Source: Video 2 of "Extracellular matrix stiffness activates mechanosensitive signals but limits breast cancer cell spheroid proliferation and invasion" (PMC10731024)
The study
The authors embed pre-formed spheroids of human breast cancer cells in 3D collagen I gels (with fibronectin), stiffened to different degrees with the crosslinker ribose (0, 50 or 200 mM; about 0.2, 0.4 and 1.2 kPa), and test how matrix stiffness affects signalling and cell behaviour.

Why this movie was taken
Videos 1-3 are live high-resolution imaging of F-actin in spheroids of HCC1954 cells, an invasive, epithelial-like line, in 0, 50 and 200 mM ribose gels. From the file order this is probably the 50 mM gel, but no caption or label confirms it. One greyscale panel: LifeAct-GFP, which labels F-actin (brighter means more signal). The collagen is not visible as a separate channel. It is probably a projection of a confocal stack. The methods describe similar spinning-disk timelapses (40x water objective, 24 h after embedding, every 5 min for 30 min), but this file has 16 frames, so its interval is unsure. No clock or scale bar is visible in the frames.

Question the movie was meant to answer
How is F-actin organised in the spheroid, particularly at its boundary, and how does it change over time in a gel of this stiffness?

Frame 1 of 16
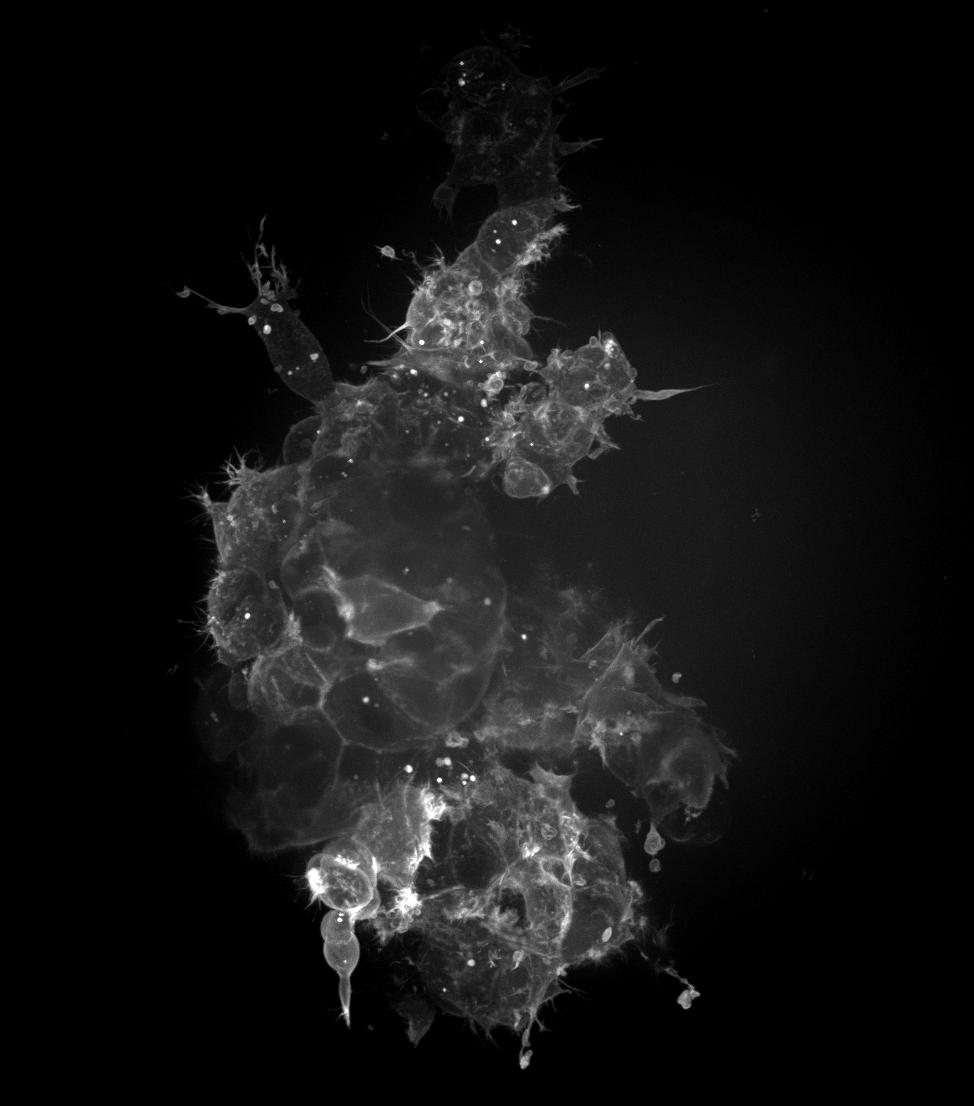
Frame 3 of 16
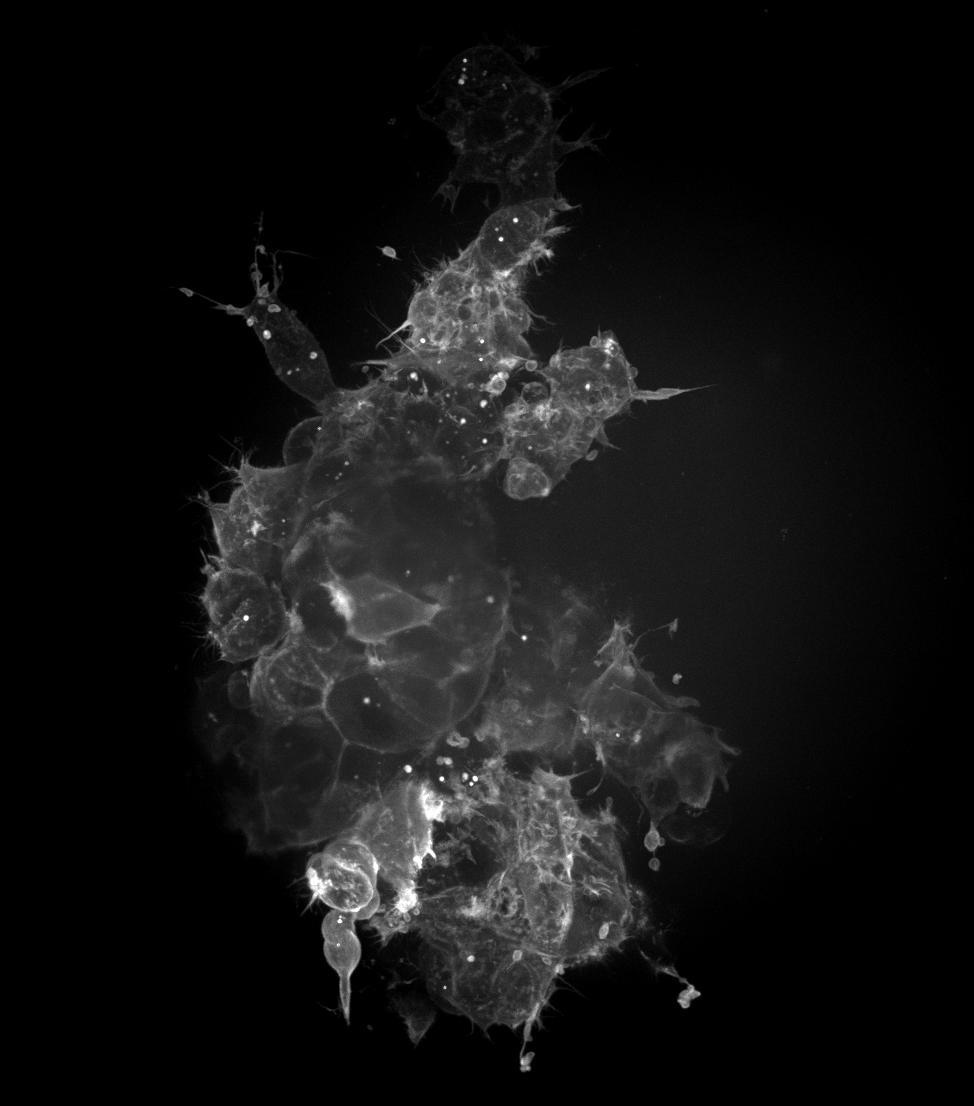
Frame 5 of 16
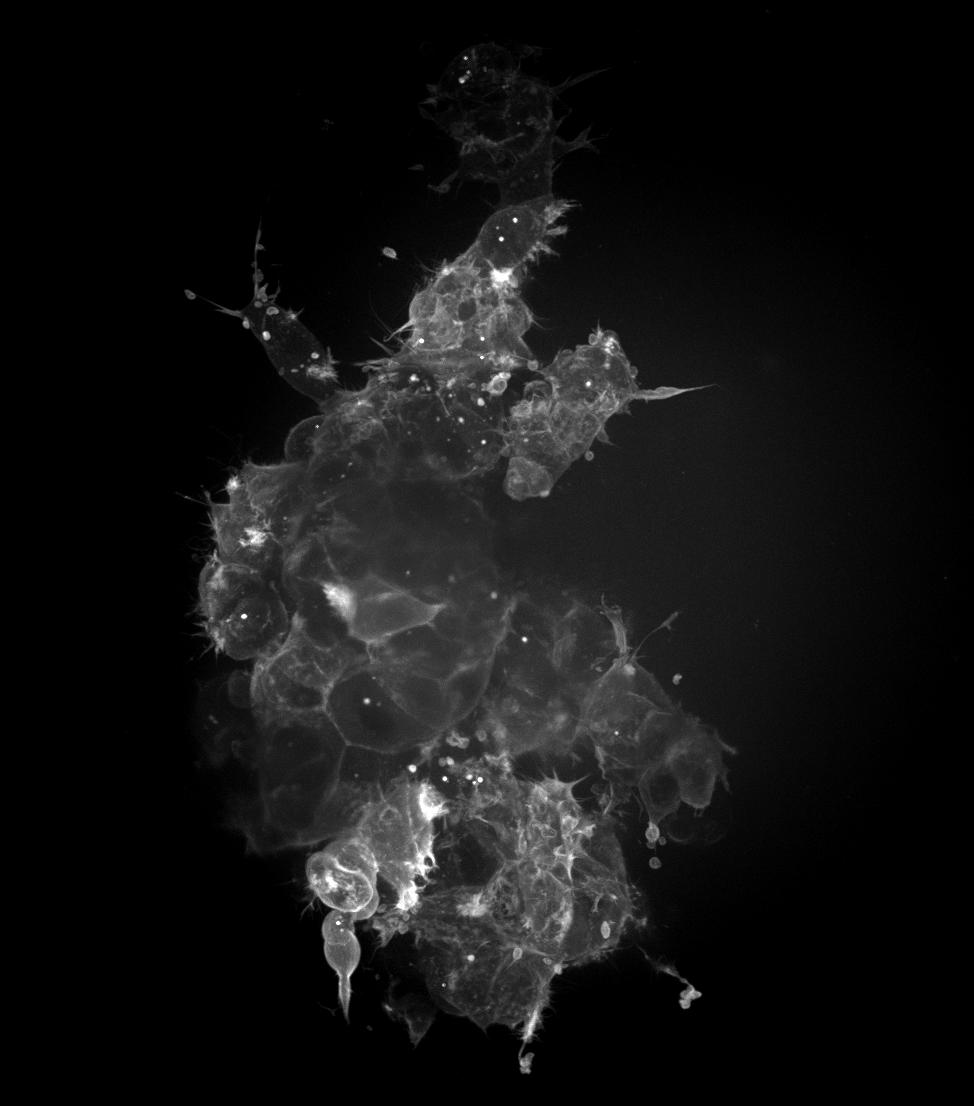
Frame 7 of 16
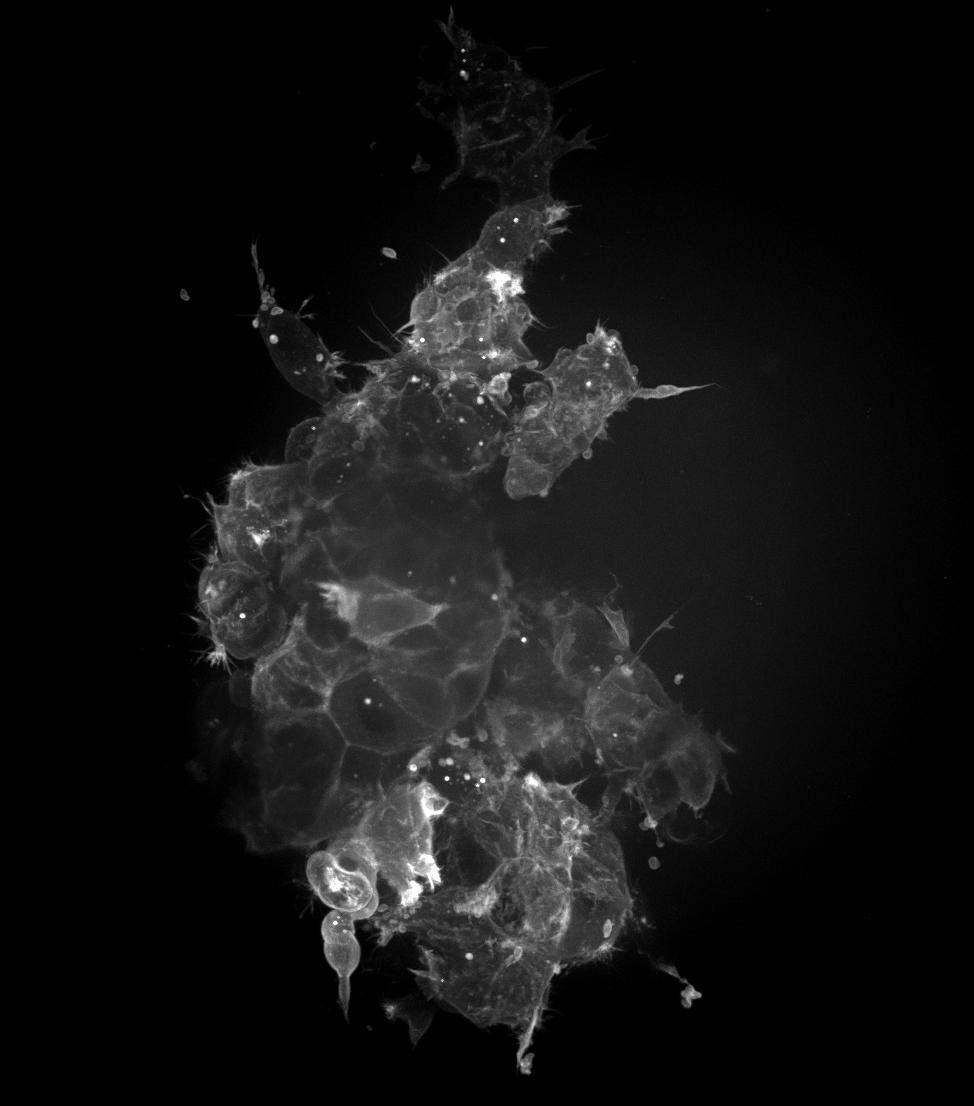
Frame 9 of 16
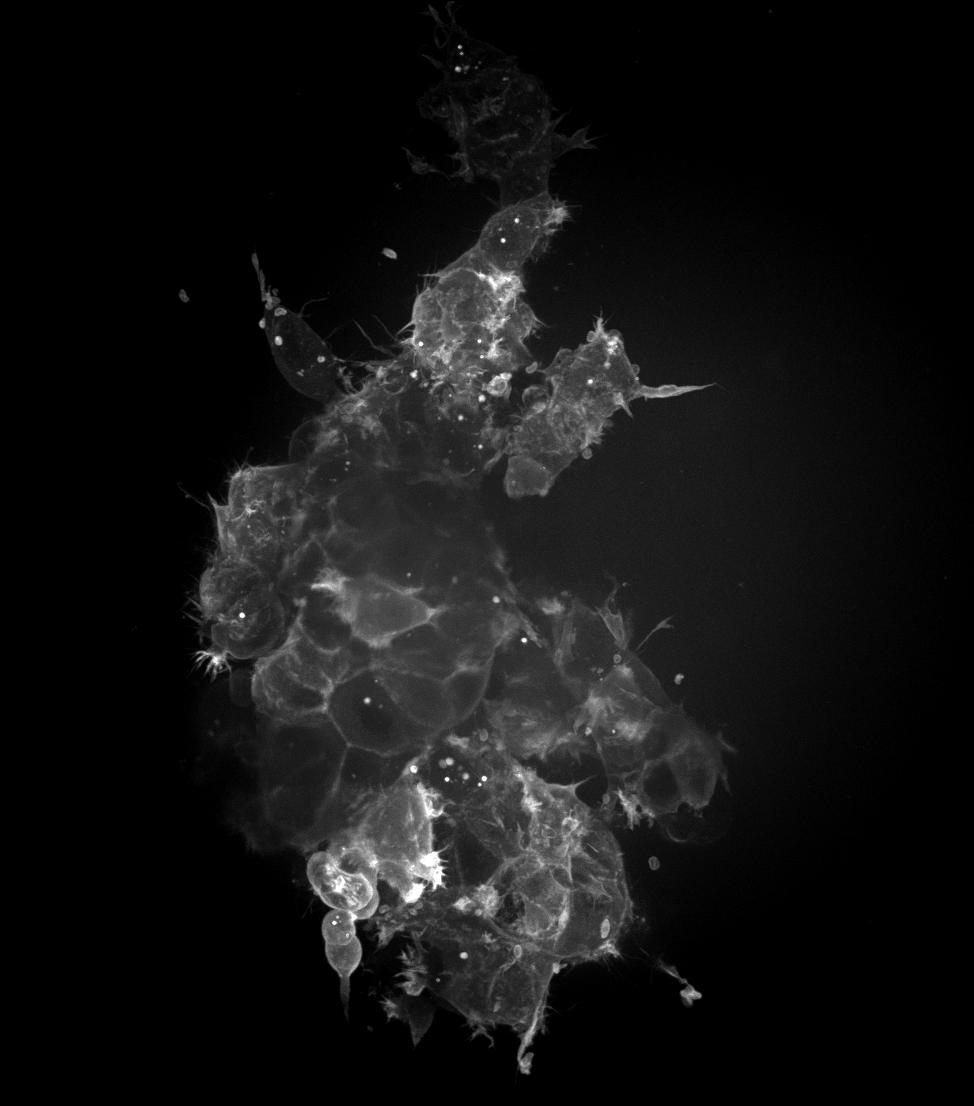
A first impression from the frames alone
A withdrawing front leaves actin-positive knobs behind that outlast the protrusion. Seen: the cell loses its branched front by frame 3. Its side branch separates from its terminal knob at frame 6 and the stub is gone by frame 7. The knob stays in nearly the same place to frame 16. The last front strand becomes separate beads ahead of a smooth body by frame 13. Known: migrasomes form on retraction fibres, usually at a cell's rear. Inference: a failed front can also deposit anchored, membrane-bound fragments, because its adhesions or collagen entanglement outlast its shaft. The fragments could mark matrix already probed. Plain breakage of a thin shaft is the simpler alternative.

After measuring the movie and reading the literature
Retracting cancer cell arms can leave fragments
In one movie of a breast cancer spheroid in a collagen gel, three thin cell arms lost their link to an actin-containing blob at or near the tip, and each blob stayed almost still in the gel to the last frame, although other arms pulled back without leaving one.

Missing tests come first. Membrane enclosure, adhesion to collagen, and the force that parts the arms cannot be tested here: the movies show only LifeAct, as one projection. The full sequence is not repeated in the other two movies.

What is seen is solid but small: three events at two sites of one spheroid, labelled 50 mM ribose in Fig 3F. A flank cell begins with a branched front and a side arm ending in an actin-positive knob. The shaft dims over frames 1-5, is parted in frame 6, and its stub is gone by frame 8. The knob stays to frame 16 with about 0.5 px jitter and steady signal after release. The same cell's last strand then beads up in view, and one bead is left from frame 13. On the right flank a bead hangs from a retracting bulb; its tether fades to background by frame 6, where background is visible, and the bead remains.

This is not the rule. In the same movie a tail, a side bead, a later spike and most fan branches withdraw without leaving anything, and two knobbed tips stay attached.

Was the arm pulled until it broke? For the main knob, probably: it moves about 5 px toward the cell and returns within two frames of losing the shaft, while nearby debris creeps inward and does not return. The right-flank bead moves about 3 px inward and does not return. So spring-back is one of two, and tension is a plausible cause rather than a shown one.

In Video 1 and Video 3 beads outlast fading arms, but those arms are not clearly joined to a cell, and loss of a tether on a further Video 1 bead failed two tests. They are compatible cases, not repeats.

Two of the three blobs exist in frame 1, so older fragments caught by an arm remain possible for those; the second-strand bead is made in view.

The paper passages, Figs 2-4 and Supplementary Figs 1-4 do not report such remnants. The behaviour is known elsewhere. The nearest opened paper films anchored filopodial tips being cleaved into actin-rich vesicles as the filopodium retracts (PMC7693753); migrasomes freed by breaking retraction fibres (PMC5674152) and breast cancer vesicle trails (PMC9091308) are close relatives. What is left as new is the setting: exploratory arms of a spheroid in 3D collagen. The idea that fragments mark probed matrix is untested. I score it as a real, modest new case of a known kind.

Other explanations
1) Migrasome or filopodial-tip vesicle made by a dedicated pathway (about 30%; it overlaps with breakage). For: ~1-2 um bead on a thread, stationary, freed when the thread breaks, as in a check. Against or missing: no TSPAN4 or integrin marker; growth seen in view for only 1 of 3.

2) Debris or older fragments already in the gel and caught by an arm (about 15% for the main knob, 15% for the right-flank bead). For: both are present in frame 1, the main knob has a thread beyond it, and other stationary specks exist. Against: the main knob changes shape with its shaft. Excluded for the second-strand bead, which forms in view.

3) A shaft too dim to see still joins them (about 10% for the main knob). For: clipped background. Against: free-ended, shortening stub; reversal of motion. Much less likely for the right-flank bead, where background is visible and tether signal reaches it.

4) The shaft leaves the imaged depth (about 5-10%). Against: it dims in place while the stub stays sharp. No z-data to test it.

5) A dying cell fragmenting (about 10%). For: bright spots and bulbs on the main cell. Against: the body stays whole to frame 16. No viability marker.

6) Blobs mark probed matrix: untested.

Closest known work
NEAREST, PMC7693753 (opened): live actin imaging of trabecular meshwork cells. Anchored filopodial tips are cleaved, leave an actin-rich vesicle, and the filopodium retracts. Same: retracting protrusion, stationary actin-positive remnant. Differs: flat culture, non-cancer cells, example filmed after a ROCK inhibitor.

PMC5674152 (opened): migrasomes on retraction fibres stay put through integrins and detach when fibres break. Differs: cell rear, 2D, molecular markers.

PMC9091308 (opened): MCF10CA breast cancer cells leave protrusion-derived, vesicle-rich trails that followers use; similar signs in chick-membrane tumours. Differs: trails behind migrating cells, no live link-loss in collagen in the passages read.

PMC11257967 (opened): review naming pulling force as a possible cause of tip scission.

LEFT AS NEW: the setting only, i.e. live link-loss at exploratory arms of an HCC1954 spheroid in a 3D collagen gel (3 events, 1 spheroid).

From memory, not found by search: melanoma cells releasing fragments in 3D collagen; if right, it leaves even less as new.

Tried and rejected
Went against the reading: right-flank bead shows no spring-back. Video1 tether test: the sector facing the body is above control only in frames 1-2 and mixed after that, so tether loss at frames 14-15 is not shown; an earlier row test read 17, 12, ... 15, 16, 20 and never fell, spoiled by the approaching body. Video3 arms do fade, 34 to 4.5, but are not seen joined to a cell, and the bead creeps ~3 px over 41 frames. Retractions without a bead are listed in the details.

Spoiled measures, dropped: Video1 line profile and right-bead gap test.

Ruled out: whole-image drift and repeated frames as causes. Local creep of up to 4 px is not ruled out as part of the main knob's inward motion.

Not attempted: fragment counts across ribose doses (one movie per dose, different frame counts, many beads already present in frame 1).

